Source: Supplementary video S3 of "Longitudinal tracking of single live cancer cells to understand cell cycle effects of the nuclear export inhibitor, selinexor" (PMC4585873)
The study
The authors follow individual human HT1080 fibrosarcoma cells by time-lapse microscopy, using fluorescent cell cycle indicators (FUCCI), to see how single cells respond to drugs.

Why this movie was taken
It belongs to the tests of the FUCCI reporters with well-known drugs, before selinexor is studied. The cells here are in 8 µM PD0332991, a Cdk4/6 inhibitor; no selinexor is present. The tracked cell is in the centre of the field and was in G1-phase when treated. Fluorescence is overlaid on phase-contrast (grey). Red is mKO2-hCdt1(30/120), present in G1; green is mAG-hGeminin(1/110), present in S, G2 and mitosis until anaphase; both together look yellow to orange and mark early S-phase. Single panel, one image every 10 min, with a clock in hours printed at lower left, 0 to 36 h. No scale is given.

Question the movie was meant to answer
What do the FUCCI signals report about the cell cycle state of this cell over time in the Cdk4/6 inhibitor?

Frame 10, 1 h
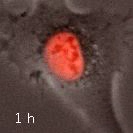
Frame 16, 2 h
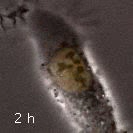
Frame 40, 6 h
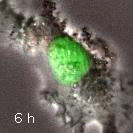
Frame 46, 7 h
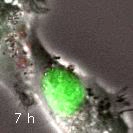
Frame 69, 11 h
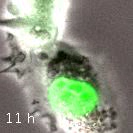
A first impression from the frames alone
S/G2 is entered through a double-low reporter state and left through a double-high one, and Cdt1 flips first both times. Seen: at about 2 to 3 h, nuclear mKO2-hCdt1 is nearly lost before much mAG-Geminin has built up, so the nucleus passes through a dim mixed state. From about 18 to 21 h, Cdt1 climbs to its display ceiling while Geminin is still very bright; Geminin then fades over about 4 h. The exit is therefore not the entry run backwards. Established: the Cdt1 fragment reports mainly SCF-Skp2 activity, which depends on Cdk2, and the Geminin fragment reports APC/C-Cdh1. Inference: the Skp2/Cdk2 side may switch before the APC/C side in both directions, as in a hysteretic circuit. Rival explanations: slow Geminin synthesis and fluorophore maturation could make the entry lag, and the Geminin ceiling could hide an early fall at exit. Cdh1 also targets Skp2, so weak APC/C-Cdh1 activity could itself bring Cdt1 back before Geminin visibly drops.

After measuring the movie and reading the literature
Cell leaves S/G2 through a two-colour state
In one cell (1 of 1 reverting cell filmed) under a CDK4/6 inhibitor, the red G1 marker came back while the green S/G2 marker was still bright, without division, whereas the earlier red-to-green change was the ordinary one with green starting at least as early as red fell; the movie cannot tell whether a hysteretic switch is behind this.

What speaks against the finding comes first. Its central claim, that Cdt1 flips first both times, fails at entry, and the exit rests on one cell: 1 of 1 reverting cell, with no second example in the 5 other movies opened. No CDK2 or APC/C sensor and no raw channels are available, so the mechanism is untested.

Entry. The nucleus does pass through a dim mixed state at about 2-3 h; red and green cross at about 16% of their display ceilings. But green is already rising at frames 5-8, and the unclipped red pixels begin to fall only at frame 9. The same holds in 4 of 4 other cells that can be timed (untreated, inactive compound, RO-3306, etoposide), and the low crossing is in 5 of 5. Fig. 1b plots it. Fast destruction of one probe and slow build-up of the other give a low crossing, so this is ordinary G1/S.

Exit. Red leaves its baseline of 2.1±1.0 at about 17.5 h and nears its ceiling by 20.8 h. Censored nuclear green, alone or times nuclear area, stays flat to frame 125 and then vanishes over about 4 h. The nucleus turns yellow, then orange, without mitosis. Bleed-through is excluded by hours of green without red. However, unclipped cytoplasmic green is down 20-27% by frames 112-118, so Geminin may begin to fall at about 18.5 h. A red lead of 0.5-1.3 h is safe; 3.5 h is only apparent. I put a true Cdt1-first order at exit at about 60%, in this cell.

Meaning. The event fits cell-cycle reversal after CDK4/6 loss. Cornwell and colleagues showed the minority fate, gradual CDK2 loss, APC/C reactivation and a roughly 15 h clock, and reported no hysteresis in CDK2. Falling CDK2/Skp2, or weak APC/C-Cdh1 removing Skp2, would give the same order. A loop between two reporters with different rates is not evidence of hysteresis.

Print. The source paper reports the reversal with this movie, and red return with green high in mitotic arrest, but not the order in reverting cells. Sakaue-Sawano 2011 reported endoreplication in a Cdk4 inhibitor. Left as new is the double-positive exit in one HT1080 cell. Some 'early S' cells at 24 h in Supplementary Fig. S1b could be such cells, but 22% exceeds the reported reverting fraction and Fig. 5e shows little yellow time in 19 cells, so this stays a suggestion.

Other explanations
1. Display ceiling hides an early Geminin fall. For: most green pixels clipped; cytoplasmic green down 20-27% at frames 112-118 and 32-35% at 119-125 against 60-95. Against: censored nuclear green and its area product stay flat to frame 125; the cell also spreads, which thins cytoplasmic signal, and nuclear import could lower the cytoplasm alone. About 40% that most of the apparent 3.5 h lead is lost this way; a lead of about 1 h would remain.
2. Green bleed-through into red. Against: red 2.1±1.0 for hours under bright green; 3 or less for 33 h in S5. Under 2%.
3. Weak APC/C-Cdh1 removes Skp2 first, restoring Cdt1 before Geminin visibly drops. Fits equally well, untested. About 35%.
4. CDK2/Skp2 falls first, APC/C follows. Untested. About 40%; compatible with PMC10338338, whose passages read do not time one against the other.
5. Missed mitosis or cell swap. Nuclear and granule pattern continuous through frames 108-142, no rounding. Under 3%.
6. Nuclear flattening, dilution or focus. Area grows 1,757 to 2,186 px over frames 126-142, but green times area falls from 330 to 92. Under 5% as a full explanation.
7. Hysteretic switch with Cdt1 first both ways. Contradicted at entry. Under 10%.

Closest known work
Nearest: PMC10338338 (opened; Cornwell 2023). CDK4/6 inhibition makes up to 15% of post-restriction-point cells gradually lose CDK2 activity and prematurely reactivate APC/C without mitosis; ~15 h clock, cyclin A2 loss; reports a lack of hysteresis in CDK2. Same: drug class, minority fate, similar timing, no division. Left as new: only that in 1 HT1080 cell the Cdt1 fragment is back before nuclear Geminin is cleared.
PMC3277280 (opened; Sakaue-Sawano 2011): late-G1 NMuMG/Fucci2 cells in a Cdk4 inhibitor undergo endoreplication, green to red without mitosis; order and overlap not analysed in the passages read.
PMC4585873 (source, opened): reports the reversal, and Cdt1 return with Geminin high in mitotic arrest.
PMC5418196 (abstract only): G2 exit after DNA damage, p21 and APC/C-Cdh1.
PMC6156224 (opened): G2 withdrawal after damage; no Cdt1/Geminin order in the passage returned.
PMC4977570 (opened): term search had no match.

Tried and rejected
Simple nuclear means were distorted by phase and clipping; replaced by background-subtracted percentiles, clip fractions and a right-censored estimate. The earlier view that S1b yellow is largely reverting cells was dropped, since 22% exceeds the stated reverting fraction. Cytoplasmic green as an unclipped check went against a long red lead. The multi-movie tracker lost the main cell in mid-movie, so main-movie numbers come from checks. S8 rounded cells carry phase halo and are used only for colour order, checked by eye. Searches 29, 30 and 36 found no paper on the exit order.

